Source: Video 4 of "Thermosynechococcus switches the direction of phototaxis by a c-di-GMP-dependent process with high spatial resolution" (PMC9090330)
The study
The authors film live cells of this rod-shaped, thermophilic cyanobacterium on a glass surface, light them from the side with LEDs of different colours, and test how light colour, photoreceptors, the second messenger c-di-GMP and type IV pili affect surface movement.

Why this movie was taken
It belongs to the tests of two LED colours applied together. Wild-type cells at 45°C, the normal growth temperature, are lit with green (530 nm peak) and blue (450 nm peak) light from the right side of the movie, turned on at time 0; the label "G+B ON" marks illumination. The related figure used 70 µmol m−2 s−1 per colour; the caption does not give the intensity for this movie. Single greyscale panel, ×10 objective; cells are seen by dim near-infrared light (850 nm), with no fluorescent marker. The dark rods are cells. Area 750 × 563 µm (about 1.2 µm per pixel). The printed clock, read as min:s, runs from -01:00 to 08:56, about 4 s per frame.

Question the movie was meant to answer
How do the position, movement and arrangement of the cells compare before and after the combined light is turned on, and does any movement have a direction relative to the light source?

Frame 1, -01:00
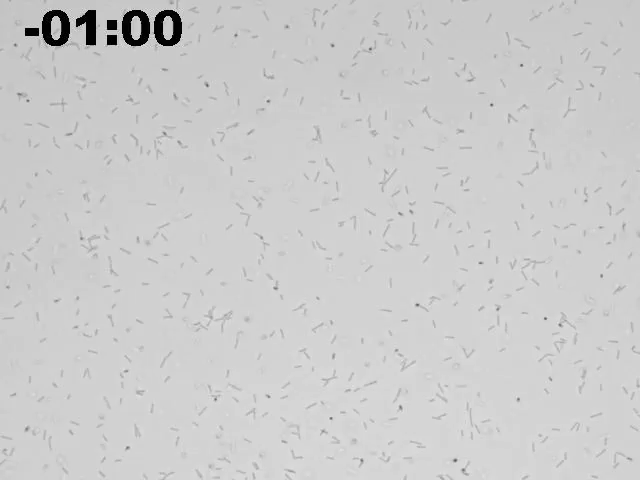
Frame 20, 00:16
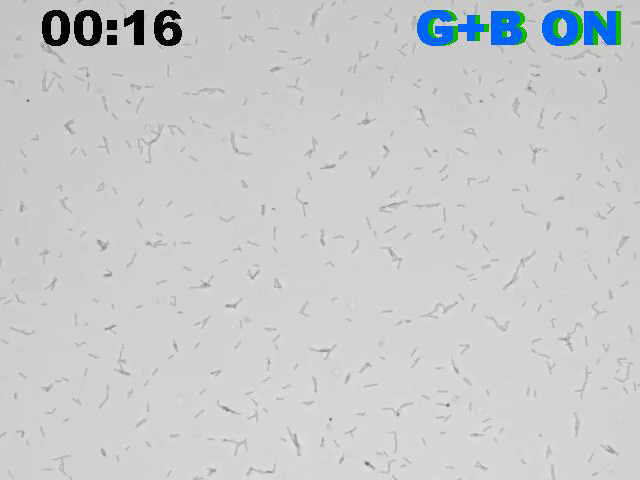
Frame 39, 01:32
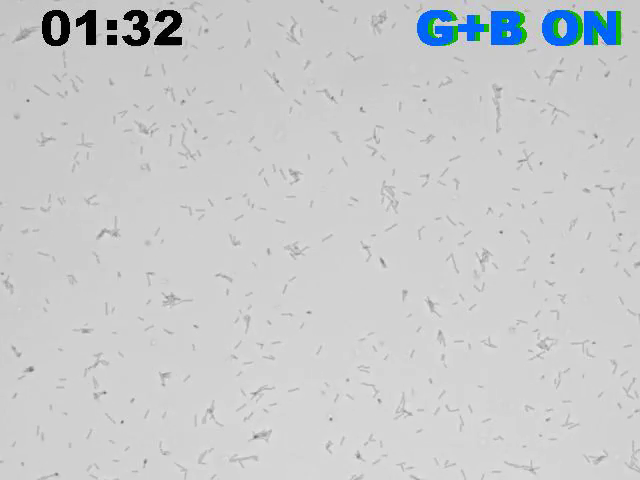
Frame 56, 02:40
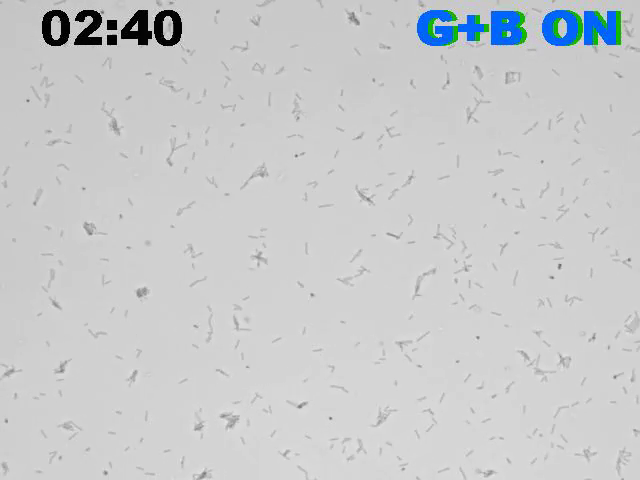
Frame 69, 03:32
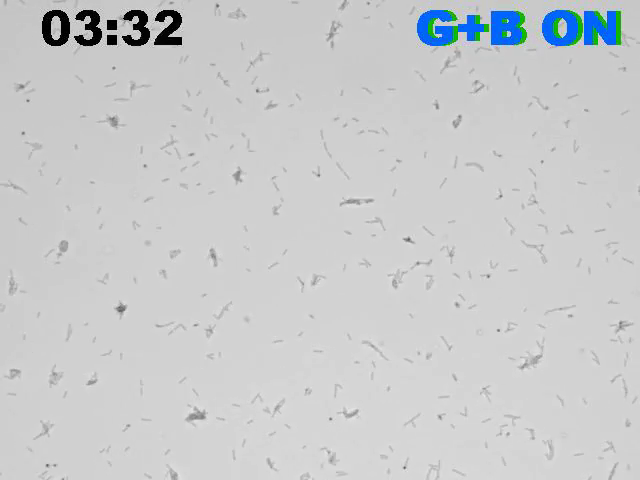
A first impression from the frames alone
Light onset abruptly tips upright cells flat, and the effect partly reverses under constant light. Seen: dark compact spots, probably pole-standing cells, stay at about 18-37 per frame throughout the dark minute. They fall to about 5 within 8 s of green+blue light, then partly return by about 00:40-01:00 although the light is unchanged. That is a fast step response followed by adaptation, and neither is mentioned in the background. My notes record the same drop in the study's green-only movie but not clearly in blue-only. Known: phycobilisomes absorb green well, whereas blue drives photosystem II poorly in cyanobacteria. Guess: a photosynthetic energy or redox jolt that resets the pili could be the trigger, rather than c-di-GMP. A green photoreceptor is equally open.

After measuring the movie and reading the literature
Green light switching briefly stops bacteria standing up
Crawling hot-spring cyanobacteria often tip up onto one end, and in the films examined this became about two to five times rarer within 20 seconds of switching on light that contained green, and also fell when the light went off.

The cause is untested: no pilus mutant, red-light, inhibitor or sham-switch movie could be examined, and blue alone was seen once. What follows concerns the behaviour itself.

Thermosynechococcus cells pull themselves over glass with pili at both ends and sometimes stand on one end. From above, a standing rod becomes a small very dark dot, as in the authors' Video 14. In the main movie about 20 dots per frame in the dark become 4 within 8-20 s of green+blue light, and about 14 later. A dot that never moves keeps its contrast across onset, so focus is not the cause there. Lying or joined rods appear at most sites where dots had been.

Cells also touch each other at onset, which could hide dots. Counting dots per isolated small object removes this. The drop remains, to 0.19 of the dark value, and recovery becomes nearly complete, 0.87.

With this corrected count, 8 of 8 onsets of light containing green fall, in six movies, including one of the delta-sesA mutant. Seven are below every earlier window; the second onset in Video 5 is ordinary fluctuation. Blue alone does not drop (0.94, one movie), and adding blue to green raises the count in 2 of 2. Removing blue has no effect in wild type (1.02) but a modest fall in delta-sesA (0.77), which weakens a strict green-only rule.

Two parts of the first reading change. Dots last seconds even in the dark: 62 of 281 have a dot nearby one frame later. Light suppresses repeated standing rather than toppling a fixed set of cells. And light OFF also lowers the count, in 6 of 6 cases. In Video 5 cells nearly stop moving then, so lost pilus drive is the simple reading; Video 6's second OFF, with little change in movement, does not fit it well. Recovery under constant light is good in three green+blue onsets (0.87-1.29) and mixed in five green ones (0.39-1.02), so adaptation is not general.

The authors show one standing cell (Figure 6A) and a 30 s delay before directed movement. The posture change sits in that delay. The two-colour figure (Figure 2-supplement 4) plots only later movement. Upright walking is known; its abrupt fall at light steps was not found in what could be read, while two close papers were not available.

Faster crawling could simply hold cells flat; an energy change or a green photoreceptor could act on the pili. Red onset, an electron-transport inhibitor, a pilus mutant and a side view at higher frame rate would decide.

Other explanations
1. Focus shift or LED jolt (5-8%): against, fixed dot unchanged in main movie; blue switching alone gives no drop. For, the green LED unit is separate and Video 5 rod contrast dips slightly; no sham control exists.
2. Spots lost by cells clumping (about 7% as main cause): tested by counting per isolated object; the drop remains in 8 of 8 onsets, so it adds to but does not make the effect.
3. Faster crawling holds cells flat, with no separate posture control (30-35%): displacement rises at green onset in Videos 1, 5 and 7; in the main movie it rises at first (2.3 to 3.05 px) then dips to 1.5 while spots are still low, which fits less well; adding blue also raised displacement briefly while spots rose, against it.
4. Photosynthetic energy or redox change (about 25% as trigger): fits green versus blue and OFF; untested.
5. Green photoreceptor (about 25%): untested, not separable from 4.
6. Blue movie simply insensitive: lower contrast and one movie, but its baseline of about 17-19 spots would show a 50-80% drop; small drops cannot be excluded.

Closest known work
Nearest opened: PMC9090330 (source): same standing posture and a roughly 30 s delay; differs in giving no time course of posture.
PMC12288463 (passages opened): review, rod-shaped cyanobacteria can walk upright on one pole, less persistently; no light-step effect in the passages read.
PMC6581867 (passages opened): Caulobacter pilus retraction stands cells up within seconds; c-di-GMP tunes pilus activity; no light.
PMC4758948 (passages opened): Synechocystis turns to new light in about 1 min; spherical, so no posture.
PMC5340875, PMC8609350: search results only, not opened.
PMC5488941 (Nakane and Nishizaka 2017) and PMC10807798 (Zhang 2024, upright walking in Synechococcus): tried, not in the open collection, so prior reports there cannot be excluded.
Left as new: the abrupt, colour-dependent fall in standing at light steps.

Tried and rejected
A loose first spot definition hid much of the drop (29 to 11-16); replaced by small round spots without immobile dots. Clumping as sole cause: rejected by the per-isolated-object count. Focus: rejected in the main movie by the fixed dot. Some automatically found 'static dots' in other movies were transient, so they are not good focus controls. 'Any light change does it': rejected by blue addition (rise in 2 of 2). 'ON only': rejected, OFF falls in 6 of 6. Simple adaptation in all movies: rejected, most green-only onsets recover partly. Video 1's clock advances 1 s per frame and conflicts with its label, so it is timed by frame. A check returned nothing and was redone. Video 11 could not be opened.

